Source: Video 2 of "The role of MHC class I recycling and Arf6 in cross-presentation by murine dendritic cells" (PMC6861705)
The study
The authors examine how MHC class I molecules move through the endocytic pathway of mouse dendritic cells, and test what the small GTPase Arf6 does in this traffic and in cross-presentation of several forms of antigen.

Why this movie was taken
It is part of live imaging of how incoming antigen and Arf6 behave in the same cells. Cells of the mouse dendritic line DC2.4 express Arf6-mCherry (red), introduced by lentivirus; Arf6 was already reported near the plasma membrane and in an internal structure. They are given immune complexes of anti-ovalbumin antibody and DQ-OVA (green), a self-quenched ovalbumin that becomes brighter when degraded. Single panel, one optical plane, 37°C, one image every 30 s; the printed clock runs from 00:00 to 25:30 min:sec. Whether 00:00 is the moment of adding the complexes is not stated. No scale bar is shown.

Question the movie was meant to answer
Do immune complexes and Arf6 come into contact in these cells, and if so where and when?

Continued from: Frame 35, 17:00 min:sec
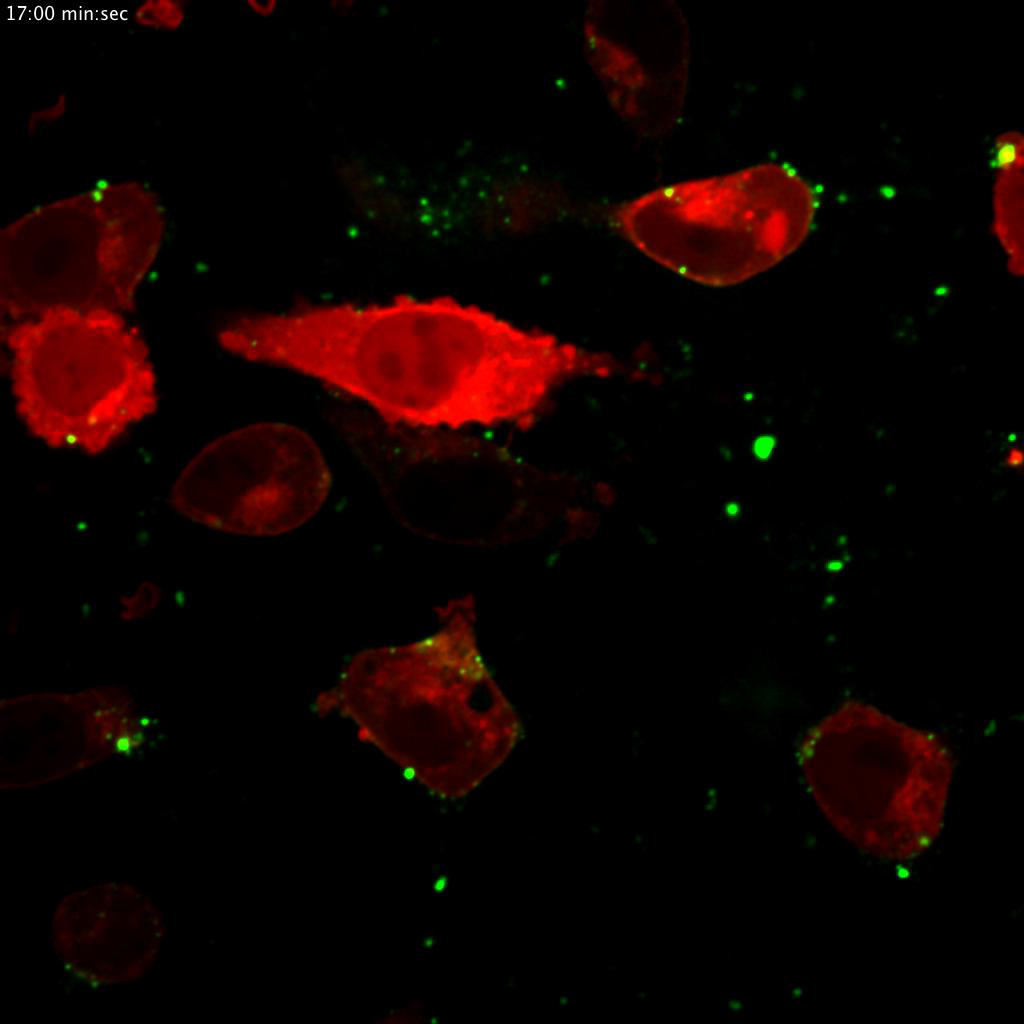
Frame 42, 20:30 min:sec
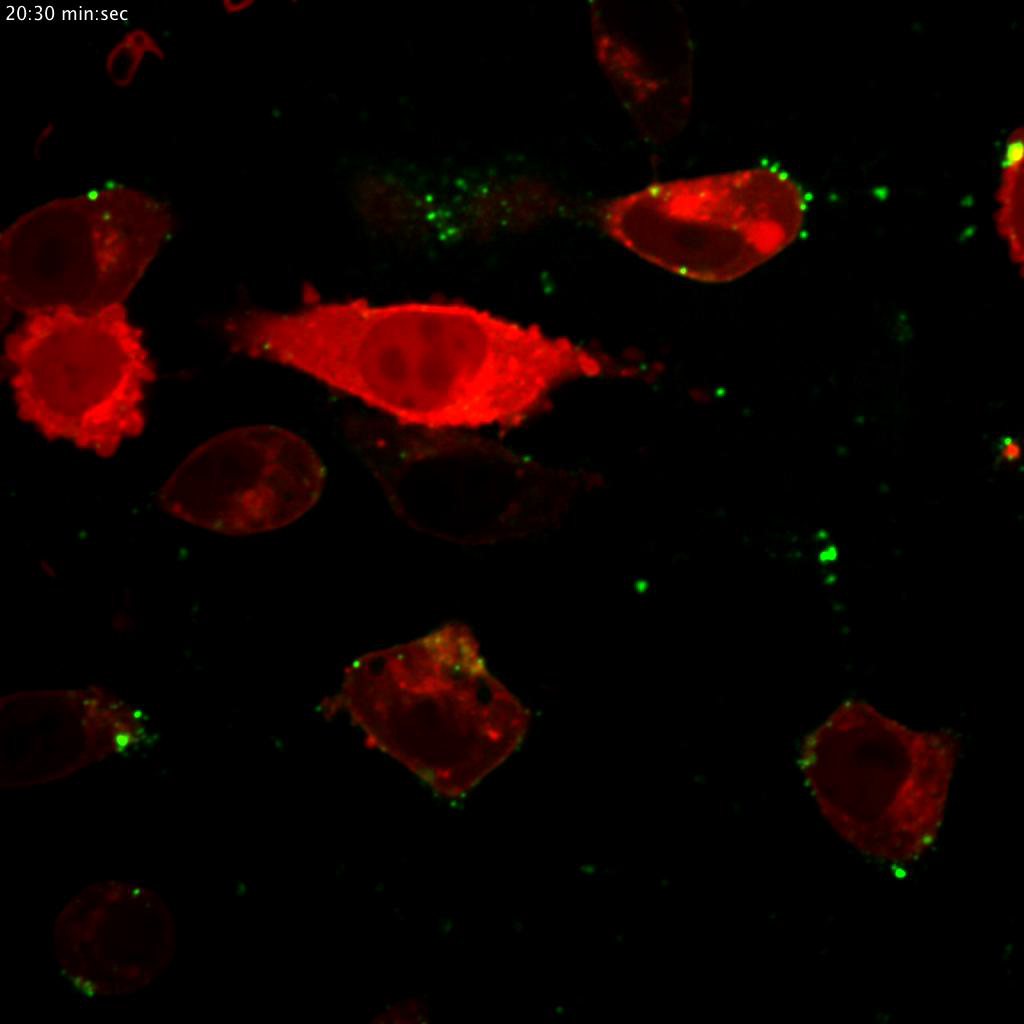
The cells are still drawing attached antigen along Arf6 membrane, and the brightest cell gives the clearest directed movement so far. Beyond its beaded process, one complex moves steadily toward the cell, as it has since about 10:00, joined from about 18:30 by a small Arf6-positive fragment. Unlike the erratic free complexes, it is probably tethered to a thin, mostly invisible strand and carried by retraction or rearward actin flow.

The central cell folds its stub back into a blunt lobe, where antigen and Arf6 still overlap in a broad, hazy patch of almost unchanged area. Uptake with early dequenching is possible, but so are crowded surface complexes. Its lower-margin complex shifts inward from 19:30 and loses most of its signal by 20:30, leaving a faint Arf6-overlapping haze just inside the outline: late uptake would fit, but so would loss from the plane. A second dark vacuole persists, again without obvious antigen inside.

In the upper-left cell, a punctum overlaps the store at 18:00 and only faint ones do by 20:30; the spiky cell's overlap is gone. The elongated cell's marginal complexes hardly move, showing that much cargo remains cortical.

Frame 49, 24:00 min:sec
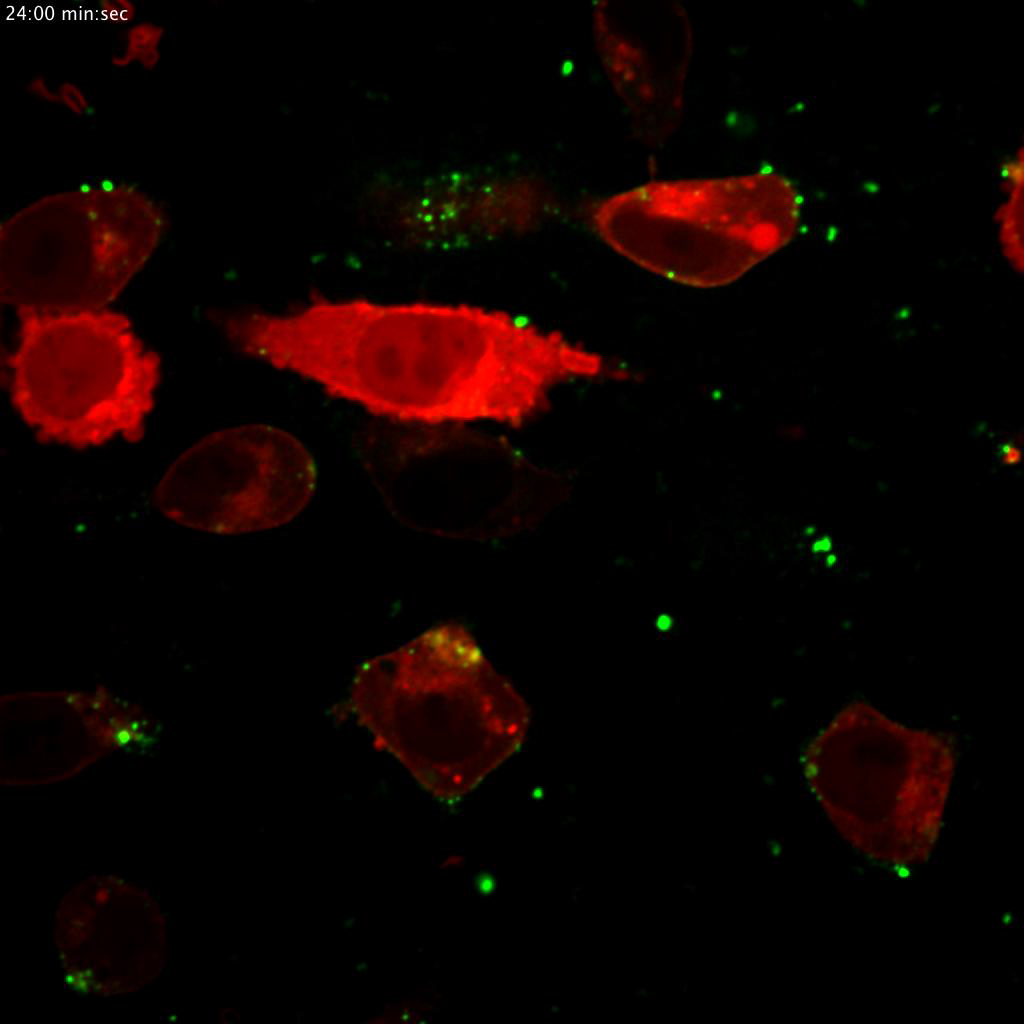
The cells' clearest antigen-Arf6 meeting remains the central cell's lobe. Its hazy overlap sharpens into several brighter Arf6-overlapping puncta by 24:00, and antigen signal there rises by about 30% since 20:30 with little growth in overlapping area, as expected if clustered complexes are being packaged into early endosomes, perhaps with some DQ-OVA dequenching; crowding in surface folds could look similar. The vacuole beside the lobe swells until 22:30 and is gone by 23:00 without filling with antigen, and Arf6-rich spots along that cell's flank and lower margin carry no obvious antigen.

Beyond the elongated cell's tapered end, a faint Arf6-positive sheet, a process or a neighbouring cell lying mostly outside the plane, now holds a group of complexes, many overlapping Arf6. The elongated cell's other marginal complexes condense into fewer bright spots still at the surface.

In the lower-right cell, a dim spot now lies just inside the flank where complexes had gathered, favouring uptake there, while its corner spot fades. The upper-left cell keeps puncta over its Arf6 store.

One correction: the complex beyond the brightest cell's shortening process has stalled and lost its Arf6-positive companion, so continuous retraction toward the cell is not supported.

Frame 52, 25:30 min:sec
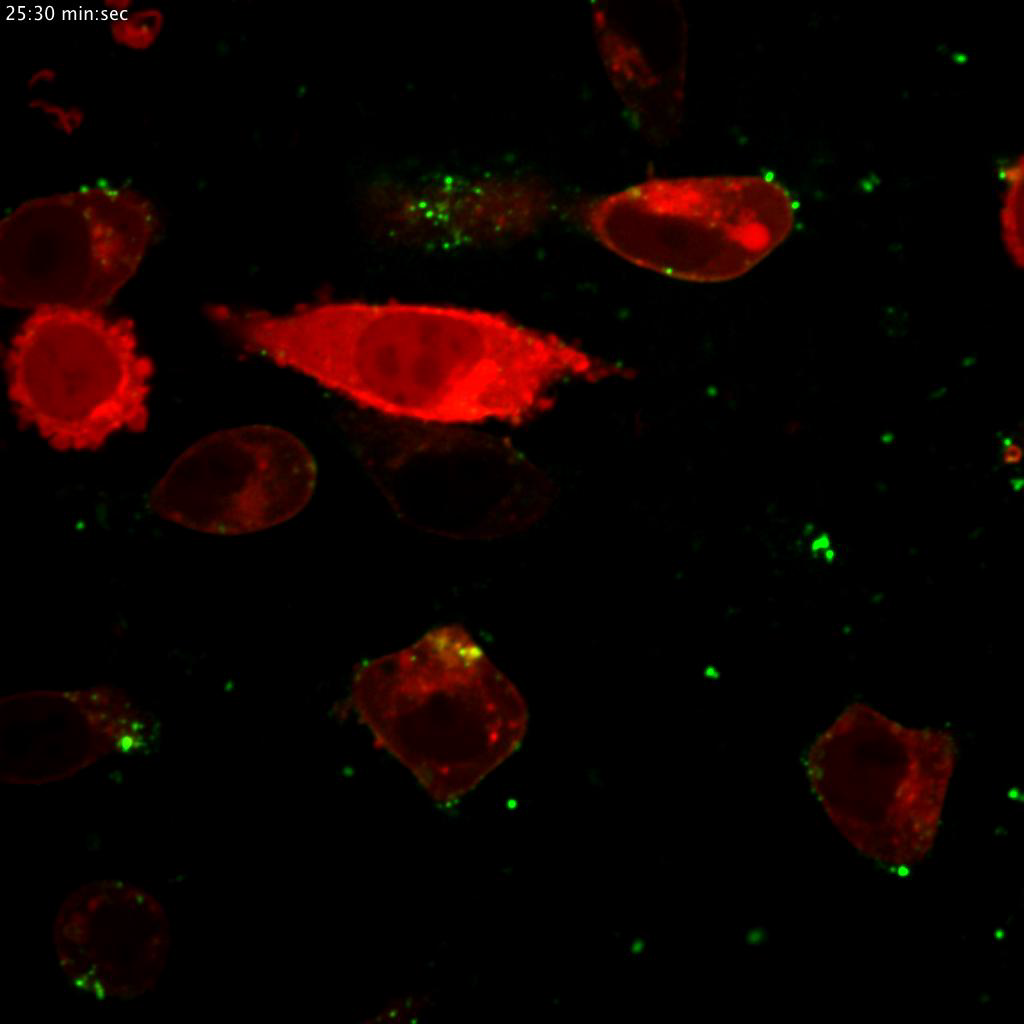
The central cell keeps its antigen-Arf6 meeting in the lobe through to the end: the overlapping puncta persist in every frame and are concentrated by 25:30 in a compact bright cluster near the lobe's edge. That persistence suits clustered complexes moving into early endosomes, but surface folds and dequenching still cannot be told apart here. Arf6-rich spots along the same cell's flank remain without obvious antigen, so Arf6 membranes are not uniformly reached by cargo.

In the lower-right cell the spot inside the flank dims, weakening my uptake reading there, while a corner complex stays on the margin. A large complex touching the brightest cell at 24:00 is gone by 24:30, so contact need not mean capture; that cell's process narrows, yet the complex beside it holds station.

Overall, the movie shows contact from the start at cortical Arf6 membrane, with later, mostly intermittent overlap at internal stores in some cells. It does not show fusion or MHC class I loading.

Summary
Dendritic cells normally capture immune complexes through Fcγ receptors, internalise them and sort the antigen, while Arf6 is known from other cells to control cortical actin and membrane recycling. At 00:00 complexes dot Arf6-positive margins and processes, and Arf6 also fills juxtanuclear stores. By 05:30 the elongated cell has gathered complexes into a patch on its lower margin and withdrawn its process, and the lower-right cell holds a spot just inside its corner, probably an endosome, that lasts until about 23:00. A punctum overlaps the spiky cell's store from 08:30 to 12:00, and others lie beside the upper-left cell's store; these contacts come and go. The central cell's large loop narrows, collapses and reshapes. Complexes crowd onto its Arf6-rich base mainly between 07:30 and 09:30, stay as a hazy overlapping patch at 20:30, and become a compact bright cluster by 25:30. Clustering and early uptake would explain this, but surface folds remain possible. Much cargo stays cortical, and degradation is not demonstrated.

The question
Partly. Complexes and Arf6 overlap from the start at the cell margin, as 00:00 shows in ruffles and processes and 05:30 shows in the elongated cell's lower patch. This fits work on macrophage phagocytosis, where Arf6 is activated as soon as particles bind (PMC6539230), although this movie does not report activation. Internal proximity appears later: the spiky cell's store carries a punctum at 10:00, and the upper-left cell's store carries puncta at 10:00 and 24:00. The strongest overlap is the central cell's lobe, which rises steeply before 10:00 and persists through 20:30 and 25:30. "When" is relative to the clock, because the time of addition is unknown. One plane and 30 s sampling cannot prove shared vesicles or fusion, nor reliably separate surface from internal antigen. MHC class I is not imaged.

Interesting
1. The spiky cell rounds up and blebs by 13:30 and stays covered in blunt blebs at 20:30, as the bright neighbour's edge roughens. Both express Arf6-mCherry strongly, while dimmer neighbours stay smoother, so overexpression or phototoxicity could be responsible. Early death is less likely: in the continuation of this recording (Video 3) the spiky cell is intact and less blebbed at 39:30. The blebbing is clear; its cause is a guess. Low-expressing and unlit controls with annexin V would test it.

2. Complexes collect at one pole: the tip of the dim lower-left cell by 10:00, and the lower edge of the round cell beneath it by 20:30, more strongly at 24:00. This may be receptor capping by actin flow. I am moderately sure of the asymmetry, less of the mechanism. Actin inhibitors and surface quenching of antigen would test it.

3. Some Arf6 stores lose compactness. The lower-right cell's patch at 00:00 is spread along its flank by 10:00. Recycling membrane may be redistributing after receptor engagement, though focus could contribute; confidence is low. Volumetric imaging with Rab11, with and without complexes, would help.

